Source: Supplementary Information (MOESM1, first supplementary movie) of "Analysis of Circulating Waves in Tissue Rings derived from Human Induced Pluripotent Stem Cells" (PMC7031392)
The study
The authors grow heart muscle cells derived from human induced pluripotent stem cells (hiPSC-CMs) as self-organised tissue rings. Dissociated cells are plated in PDMS wells of 8 mm inner diameter with a central pillar, and form a thick ring within 2 days. Electrical activity in rings of different diameters is compared with a one-dimensional computer model.

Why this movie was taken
It appears to be one of the experimental recordings behind the modelling. The cells express the calcium indicator GCaMP3 (green, brighter when calcium rises), excited at 450-490 nm and imaged by fluorescence microscopy with a CCD camera, 8 × 8 binning. Single panel. The methods give 30 frames per second; it is not stated whether all frames were kept. The caption names no condition: from the small ring it is probably the 1-mm size (others were 3 and 5 mm), perhaps at day 6 of culture, but this is unsure. No external stimulation is described. No scale bar or clock.

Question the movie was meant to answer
Does the calcium signal in the ring change over time, and if so, where and in what pattern?

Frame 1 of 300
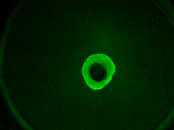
Heart muscle cells derived from human iPS cells have joined into a closed, thick-walled ring around a central opening, where the pillar of the PDMS well would sit. If the faint arcs at the edge of the field are the 8-mm well wall, the tissue is roughly 1.5 mm across, in keeping with the suspected 1-mm ring. In cardiac muscle generally, an action potential opens L-type calcium channels, the entering calcium releases more from the sarcoplasmic reticulum, and the rise drives contraction before pumps and exchangers clear it. Gap junctions pass the excitation from cell to cell. GCaMP3 reports the calcium step, so it follows electrical activity indirectly and with some lag.

A ring gives excitation a path with no end. A spontaneously firing site should send two waves that collide on the far side, whereas a wave blocked in one direction can keep circulating if the tissue behind it recovers in time. The recording can tell these apart by the order in which segments brighten.

Here GCaMP3 signal fills the whole circumference without a gap, slightly stronger along one short arc. That could be locally higher calcium, but thicker tissue or more indicator would look the same. A single frame cannot say whether the ring is resting or active.

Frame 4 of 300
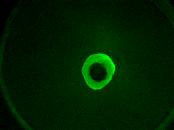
Heart muscle cells in one sector of the ring are now raising their calcium while cells in the neighbouring sector lower theirs. Over these four frames GCaMP3 brightens stepwise at the ring's slight outward corner and along the broad-walled arc beside it. On the other side of the corner, the segment that was brightest at the start fades, as do the lower arc and, more weakly, the opposite wall. Tissue thickness and indicator content cannot change within about 0.1 s (if every frame was kept at 30 per second), so the rise is most likely the upstroke of a calcium transient, probably calcium entry plus sarcoplasmic reticulum release after local action potentials.

The lag between sectors means the ring is not firing as one unit. The corner rises as its neighbour on one side falls and just before the broad arc on the other, so excitation is probably passing through the corner rather than starting there. A few frames cannot yet separate a single travelling beat from a wave already circulating. The ring's outline stays the same, so no contraction is visible yet; at this resolution a small shortening would be missed.

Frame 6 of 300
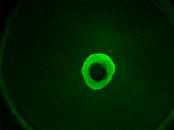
The calcium rise is spreading from cell to cell along the ring, and so far only one way. GCaMP3 was strongest from the outward corner into the broad arc. It now extends further along that arc and into the wall opposite the corner, while the corner has begun to dim, so the crest has moved counterclockwise as viewed. Gap-junction current probably excites each next segment, and the dimming behind would be early calcium removal by SERCA pumps and the sodium-calcium exchanger.

The segment on the other side of the corner keeps dimming, as it has in every frame since the first, so its transient came before the corner's and it is now clearing calcium. A pacemaker at the corner should send waves both ways, so this order argues against that simple case and favours a one-way, possibly circulating wave. The step covers only about 0.07 s if every frame was kept. A second rise in that dimming segment, followed by the corner again, would be the real test. The ring shows no clear shortening.

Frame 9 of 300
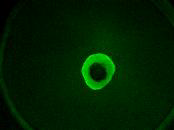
The calcium wave has kept going the same way and is now entering the far side of the ring. GCaMP3 was strongest in the broad arc, then in the wall opposite the corner. It is now rising in the lower arc while the broad arc fades, so each segment takes its turn rather than the whole ring firing together. Local current through gap junctions probably excites the resting cells ahead, while the cells behind are still refractory and clearing calcium, which would keep the wave from turning back.

The segment between the lower arc and the corner shows no clear rise of its own. With no opposing wave seen, a two-way spread from one pacemaker looks less likely. A single one-way beat is still possible, because the wave has not yet returned to the corner. The contrast between crest and trough is modest, probably because neither calcium nor the indicator falls fully to baseline before the next rise. The ring still does not visibly shorten.

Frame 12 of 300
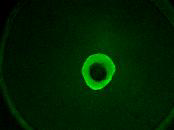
The wave has nearly completed its first observed lap, because the last segment in its path is firing again. GCaMP3 rises first in the lower arc, then in the segment between that arc and the corner, which was bright when filming began, faded to its lowest level by frame 9 and now rises a second time. Meanwhile the broad arc has dimmed as its cells presumably clear calcium. The activation of this segment from the lower-arc side, after the rest of the ring, argues against a second wave having left the corner in the other direction.

If every frame was kept, this near-complete circuit took roughly 0.37 s. On the estimated tissue size this is only about 1 cm/s, which is slow for heart muscle. Immature coupling or incompletely recovered sodium channels could explain such slowness, and it would give cells ahead time to recover. The corner's outer edge is just starting to brighten, but its own re-excitation is not yet clear, so re-entry is favoured rather than proven.

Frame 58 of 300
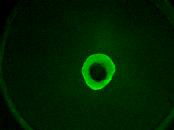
The ring is sustaining a circulating wave of excitation, and the test left open earlier is now met. By frames 13 to 15, GCaMP3 signal had run from the segment between the lower arc and the corner into the corner itself and on into the broad arc, a first observed re-entry that every lap since has repeated. The lap ending here shows the same order: corner, broad arc, opposite wall, lower arc and that last segment. One crest is always somewhere on the ring, with no silent pause in which a pacemaker would have to fire, so re-entry is now by far the best explanation. Neither the corner nor the broad arc was a starting site; the wave was already in the last segment and heading for the corner when filming began.

A lap takes about 11.5 frames, roughly 0.38 s or 2.6 per second if all frames were kept. Comparable hiPSC-CM rings beat spontaneously at only about 0.2 per second, and at about 2.4 with one re-entrant wave [PMC7070090]. Each cell must therefore recover excitability within one lap, probably with a shortened action potential and incomplete calcium removal. What started the circulation is not shown.

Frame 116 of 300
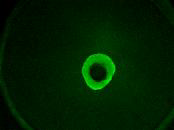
The ring is still in re-entry, with no visible change in direction, pattern or pace since frame 58. In the latest lap, the GCaMP3 crest passes from the segment between the lower arc and the corner through the corner, broad arc and opposite wall, then back round the lower arc to where it began. This takes about 11.5 frames, and five laps separate frames 58 and 116.

Such regularity suggests that the tissue path and conduction speed set the rhythm. There is probably an excitable gap, a stretch of recovered cells between the wavefront and its refractory tail, which makes the circuit hard to break. A mid-wall path of roughly 3.6 mm, crossed at about 0.9 cm/s, leaves each cell under 0.4 s to recover.

The ring's outline stays steady. Segments contracting in turn could partly stretch their neighbours and hide overall shortening, though weak contraction would look similar.

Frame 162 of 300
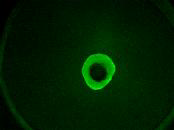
The ring is still in the same re-entry, with no visible change in direction, pace or wave pattern since frame 116. In the lap ending here, the GCaMP3 crest passes through the corner, sweeps the broad arc and the wall opposite the corner, and returns through the lower arc toward the corner. The wave stands almost where it stood 46 frames ago, four laps of about 11.5 frames earlier.

The new information is persistence: about fourteen laps since filming began without clear slowing or a shift in path. The wave crest and the dimmer tissue ahead of it also keep similar GCaMP3 levels, so calcium entry and removal are probably balanced on each lap, with no obvious calcium build-up, though GCaMP3 is too slow to exclude small beat-to-beat differences. Any spontaneously active cells are probably captured by the wave before they can fire on their own.

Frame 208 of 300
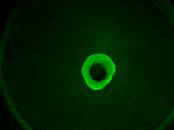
The ring is still held in the same re-entry, with no visible change in direction, pace or wave pattern since frame 162. In the latest lap, the GCaMP3 crest leaves the segment beside the lower arc, crosses the corner, sweeps the broad arc and the opposite wall, and comes back through the lower arc after about 11 frames. The similar wave position 46 frames apart again fits four laps, or about eighteen since filming began.

The crest moves on fairly evenly, and no segment clearly holds it up, although a delay shorter than a frame or two would be missed. Slow conduction is therefore probably spread around the ring, as expected for immature, modestly coupled cells, rather than caused by one narrow bottleneck. The single wave keeps circling the same central opening, so that non-excitable hole probably anchors it, leaving it no tissue into which it could drift and die out.

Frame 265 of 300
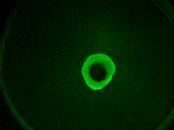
The ring is still held in the same re-entry, with no visible change in direction, path or pattern since frame 208. In the latest lap, the GCaMP3 crest passes from the segment beside the lower arc through the corner, then along the broad arc and opposite wall, and is back in the lower arc and nearing that segment after 11 frames.

The wave now stands at most about a frame behind its position at frame 208. That fits five laps of roughly 11.4 frames, or about 23 since filming began, although not every lap was examined. Because timing errors add up from lap to lap, cycle length has probably shifted by no more than a few percent. The cells' refractoriness and gap-junction coupling thus seem to be in steady state, with no sign of the fatigue or ion loading that rapid firing can cause in heart muscle. Without stimulation or a new region of block, nothing visible here would end the circulation.

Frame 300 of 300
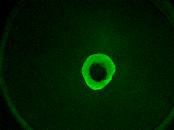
The ring is still in the same re-entry when the recording ends, and nothing has interrupted it. In the last lap, the GCaMP3 crest leaves the segment beside the lower arc, crosses the corner, runs through the broad arc and opposite wall, and re-enters the lower arc and that same segment 11 frames later. The 35 frames since frame 265 fit three laps, making about 26 in all, although not every lap was examined.

So calcium does change over time, as one crest always travelling the same way round the ring. The last cells to fire probably re-excite the first through gap junctions, so no pacemaker is needed. The excitable gap proposed earlier remains an inference: dim tissue ahead of the crest has lower calcium, but GCaMP3 cannot show when its membrane recovered, which would need voltage recording or a timed extra stimulus. The movie also leaves open how the circulation began.

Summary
Human iPS-derived heart muscle cells form a closed, electrically coupled ring in which one wave of excitation circulates throughout. As each segment fires, calcium enters and is probably amplified by release from the sarcoplasmic reticulum, so GCaMP3 brightens. Gap-junction current then probably excites the segment ahead, while the cells behind stay refractory and clear calcium. When filming begins, the crest is in the segment between the lower arc and the outward corner. It stands near the corner and broad arc at frame 4 and in the opposite wall at frame 9, with its front entering the lower arc. It returns to that last segment by frame 12 and re-enters the corner by frames 13 to 15, and every later lap repeats this. A lap takes 11.5 frames, or 0.38 s (2.6 per second) if all frames were kept at 30 per second, and it varies by less than about 1% over 26 laps in roughly 10 s. Re-entry was already running at the start and had not stopped at the end.

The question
Yes. Calcium rises and falls in every segment of the ring, in sequence, as a single wave travelling counterclockwise as viewed: corner, broad arc, opposite wall, lower arc, last segment, corner again. Frames 1 to 15 show one full lap and the re-entry, and the laps ending at frames 58, 116, 162, 208, 265 and 300 repeat it. No segment dropped a beat. The movie answers the question clearly for timing, place and pattern. It answers the mechanism only partly: re-entry is strongly supported, but voltage was not recorded, and how it began was not seen.

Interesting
Successive calcium rises look alike: any strong–weak alternation is under about 2% of the transient in every segment checked. Calcium cycling may therefore keep pace at 2.6 per second. I am moderately sure, because GCaMP3 releases calcium slowly (half-time about 0.46 s at 20 °C [PMC4630588]) and would smooth out small differences. Faster calcium and voltage dyes, with pacing at rising rates, would show where alternans begins.

Conduction appears very slow. On the estimated ring size, a lap follows about 2.4 mm at the inner edge or 4.7 mm at the outer edge, giving roughly 0.6 to 1.2 cm/s (0.9 mid-wall). In comparable rings, re-entrant waves run at about 2 cm/s against about 6 cm/s for slow spontaneous beats, and they run slower in smaller rings [PMC7070090]. Incomplete recovery at this fast rate is therefore a likely part of the cause, with weak coupling possible as well. The slowness is fairly sure if scale and frame rate hold, but the cause is a guess. Mapping conduction during slow pacing, connexin-43 staining and sodium-channel block could separate the causes.

The ring as a whole shows no shortening despite repeated calcium rises: its mean outer radius stays constant to within about 0.5% over the cycle. Contraction may be weak, incompletely relaxed, or offset by stretch of neighbouring segments. I am unsure about local movement, as small shifts would be lost to binning. High-resolution bright-field imaging, with and without a myosin inhibitor, would test this.

